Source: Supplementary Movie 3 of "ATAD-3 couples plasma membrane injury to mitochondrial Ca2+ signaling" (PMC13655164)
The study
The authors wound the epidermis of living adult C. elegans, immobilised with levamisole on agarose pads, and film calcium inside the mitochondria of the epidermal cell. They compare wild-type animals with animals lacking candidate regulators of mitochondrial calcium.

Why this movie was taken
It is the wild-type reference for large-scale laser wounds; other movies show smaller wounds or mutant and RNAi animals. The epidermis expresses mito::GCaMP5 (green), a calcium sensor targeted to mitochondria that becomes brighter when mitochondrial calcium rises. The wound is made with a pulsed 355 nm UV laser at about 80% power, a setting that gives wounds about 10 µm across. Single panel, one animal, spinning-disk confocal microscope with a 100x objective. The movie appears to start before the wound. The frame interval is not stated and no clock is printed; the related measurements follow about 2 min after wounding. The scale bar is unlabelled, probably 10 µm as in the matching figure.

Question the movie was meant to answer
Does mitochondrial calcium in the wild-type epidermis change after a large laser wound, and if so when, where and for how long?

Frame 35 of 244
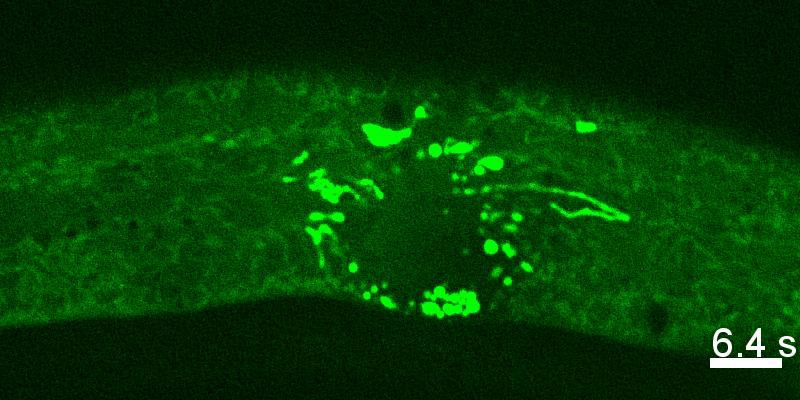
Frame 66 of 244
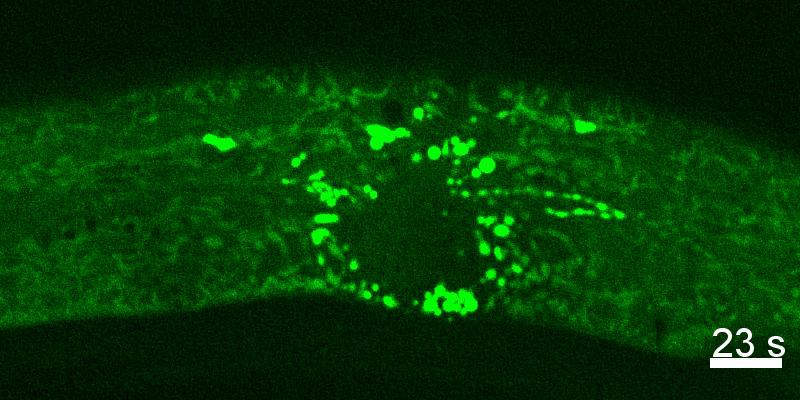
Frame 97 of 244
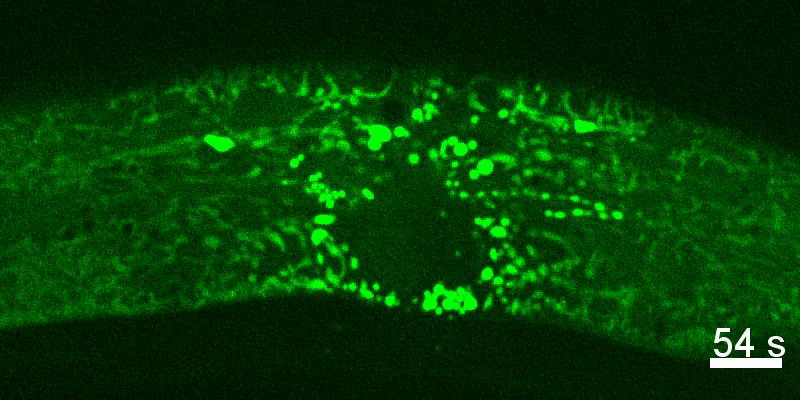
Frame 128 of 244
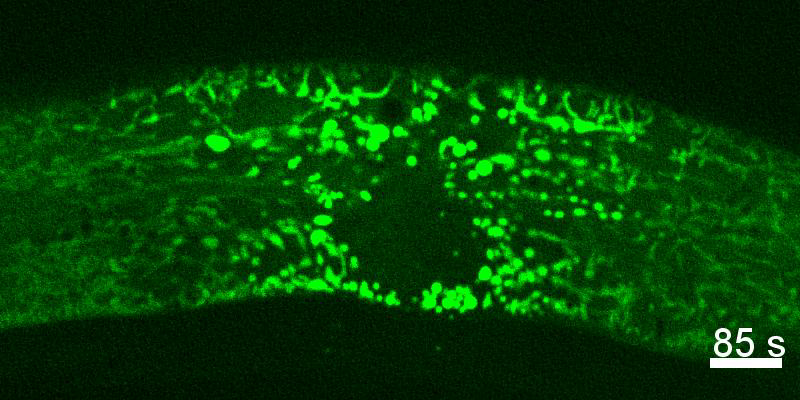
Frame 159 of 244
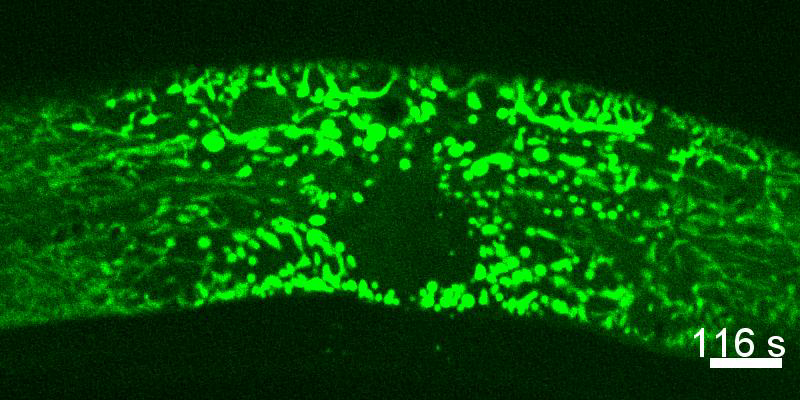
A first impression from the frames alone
A slow mitochondrial loading front that speeds up with distance, long after the cytosolic signal has crossed the tissue. Frames show the diffuse signal filling the field within about 3 s (frames 4-21) while distant tubules stay dim. Bright mitochondria then reach roughly 30 µm by 54 s, 40 µm by 111 s, 50-55 µm by 130 s and the far field by about 155 s, if the bar is 10 µm. A signal diffusing passively from a point source should slow with distance; this front moves faster after about 112 s than before. Inference: either each mitochondrion integrates a long cytosolic elevation until efflux or buffering fails, or loading is partly regenerative, with a loaded mitochondrion sensitising its neighbours through released calcium, ROS or local ER release. The second would be a mitochondria-to-mitochondria wave distinct from the cytosolic wave. An acquisition step near 112 s coincides with the speed-up, and the sensor's steep calcium response could exaggerate it.

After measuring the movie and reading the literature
Slow front is the known uniporter-mutant response, probably mislabelled
The slow spread of calcium loading seen here is real, but it matches what the paper reports for worms lacking the mitochondrial calcium uniporter (the files for Movies 3 and 4 look swapped), and its apparent late speed-up begins at a point where the recording itself seems to change.

What could not be tested comes first: no genotype mark is in the pixels, Fig. 1a was not available, and the true frame interval after 112 s is unknown. The mechanism of loading is untested.

After a large wound, calcium enters the worm's epidermal cell and mitochondria take it up. In this 'wild-type' movie the diffuse signal crosses the tissue in seconds, yet mitochondria load outward over two minutes, apparently faster late on. The first reader proposed a regenerative wave among mitochondria.

The slow outward loading is real in this one animal. Time to brighten rises with distance in 571 tiles (rho 0.70), and in the 211 that brighten before the late change (rho 0.59). Meanwhile the diffuse signal stays raised.

The acceleration is not good evidence for a wave. Beyond 20 um, 202 of 271 tiles change slope in frames 150-157; in Movie 5, another animal, 214 of 265 do. The Movie 4 animal, already at plateau, brightens at the same frame by 17%, against -1% at a placebo boundary. After the change loading is nearly synchronous (277 tiles, rho 0.13). Cells do not share a file position, so I infer a new recording block. Against this, break times keep a weak distance order (rho 0.25), only 19 of 52 Movie 4 tiles break there, the earlier block switch gives the same brightening only in Movie 1, and drift tests disagree. Some real acceleration remains possible.

The larger surprise is the genotype. The paper reports wild-type waves at 7.258 um/s, fitted at 1-4 s, and in mcu-1 mutants scattered bright mitochondria for 30 s and then slow outward uptake. The file labelled mcu-1 gives 7.1-7.6 um/s in that window; the file labelled wild type is the slow one, though slower than the paper's mcu-1 mean. Responses at 5, 30 and 120 s are 7.3, 6.9, 6.5 in the Movie 4 file and 1.7, 1.6, 3.1 here; plotted means are near 9, 9, 9 for wild type and 2, 2, 5 for mcu-1. Controls in Supplementary Fig. 3 are bright at 5 s. By eye, the wild-type row of Supplementary Fig. 1c is the Movie 4 animal. Two of two files thus fit the opposite label (about 92%).

Read this way, the movie shows the paper's own headline phenotype: delayed, MCU-independent uptake. Residual uptake without MCU is also known in worm pharynx. What remains useful is a caution about the files: check the labels of Movies 3 and 4, and do not measure speeds across 112 s.

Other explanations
1. Files correctly labelled and this WT animal is an outlier: about 7%. It would have to match mcu-1 in latency, response size and pattern while the mcu-1 file matches published WT speed.
2. Regenerative mitochondrion-to-mitochondrion wave: about 4%. For: distance order before the break, 211 tiles, rho 0.59. Against: its specific argument, acceleration, is locked to one file position, and late loading is nearly synchronous (277 tiles, rho 0.13), with no travelling late front. Neighbour-to-neighbour causation untested and not testable in one channel.
3. Each mitochondrion integrates a long cytosolic elevation through a slow non-MCU route, graded with distance: about 60% as mechanism, untested. For: diffuse signal stays raised. Against: that signal may be sensor outside mitochondria or out-of-focus light; cytosolic calcium was not imaged.
4. Some real late acceleration in addition to the recording change: about 20%. For: weak residual distance order of the breaks (rho 0.25). Cannot be removed without true time stamps.
5. Gain or exposure step alone: not favoured; background is unchanged and slope changes as well as level.

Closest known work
PMC13655164 (opened; source, nearest): the same delayed wound-centred uptake, published as the mcu-1 phenotype. Left over as new: only the apparent file exchange and the break at frame 155, which concern the data files and not biology.
PMC7696937 (opened in part): another mitochondrial calcium uptake pathway remains in mcu-1 knockout C. elegans pharynx; no wound, no front in the passages read.
PMC9712903 (opened in part): review; wounding triggers rapid MCU-dependent uptake and ROS, with the ROS response ablated in mcu-1 mutants; no slow front in the passages read.
PMC7044169 (abstract opening only, not opened): wound-induced MIRO-1- and calcium-dependent mitochondrial fragmentation; concerns beading, not loading order.

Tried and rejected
Background step at frame 155: none. Longer block-3 interval from drift and decorrelation: main and Movie 4 file drift more per frame after 155, Movie 5 less; not decisive. Block-boundary brightening as calibration at the 10 s switch: present in Movie 1, absent in main and Movie 4 file, opposite in Movie 5; supportive at best. Paper-style global half-maximum front: could not follow the main movie before about 90 s. Slope breaks at 10-20 um: tiles noisy or already loaded. Step test in Movies 6 and 7: uninformative. Identity of the Movie 4 animal with Supplementary Fig. 1c judged by eye only; no pixel registration, since figures are not in the sandbox. Movie 2 not opened (limit reached).

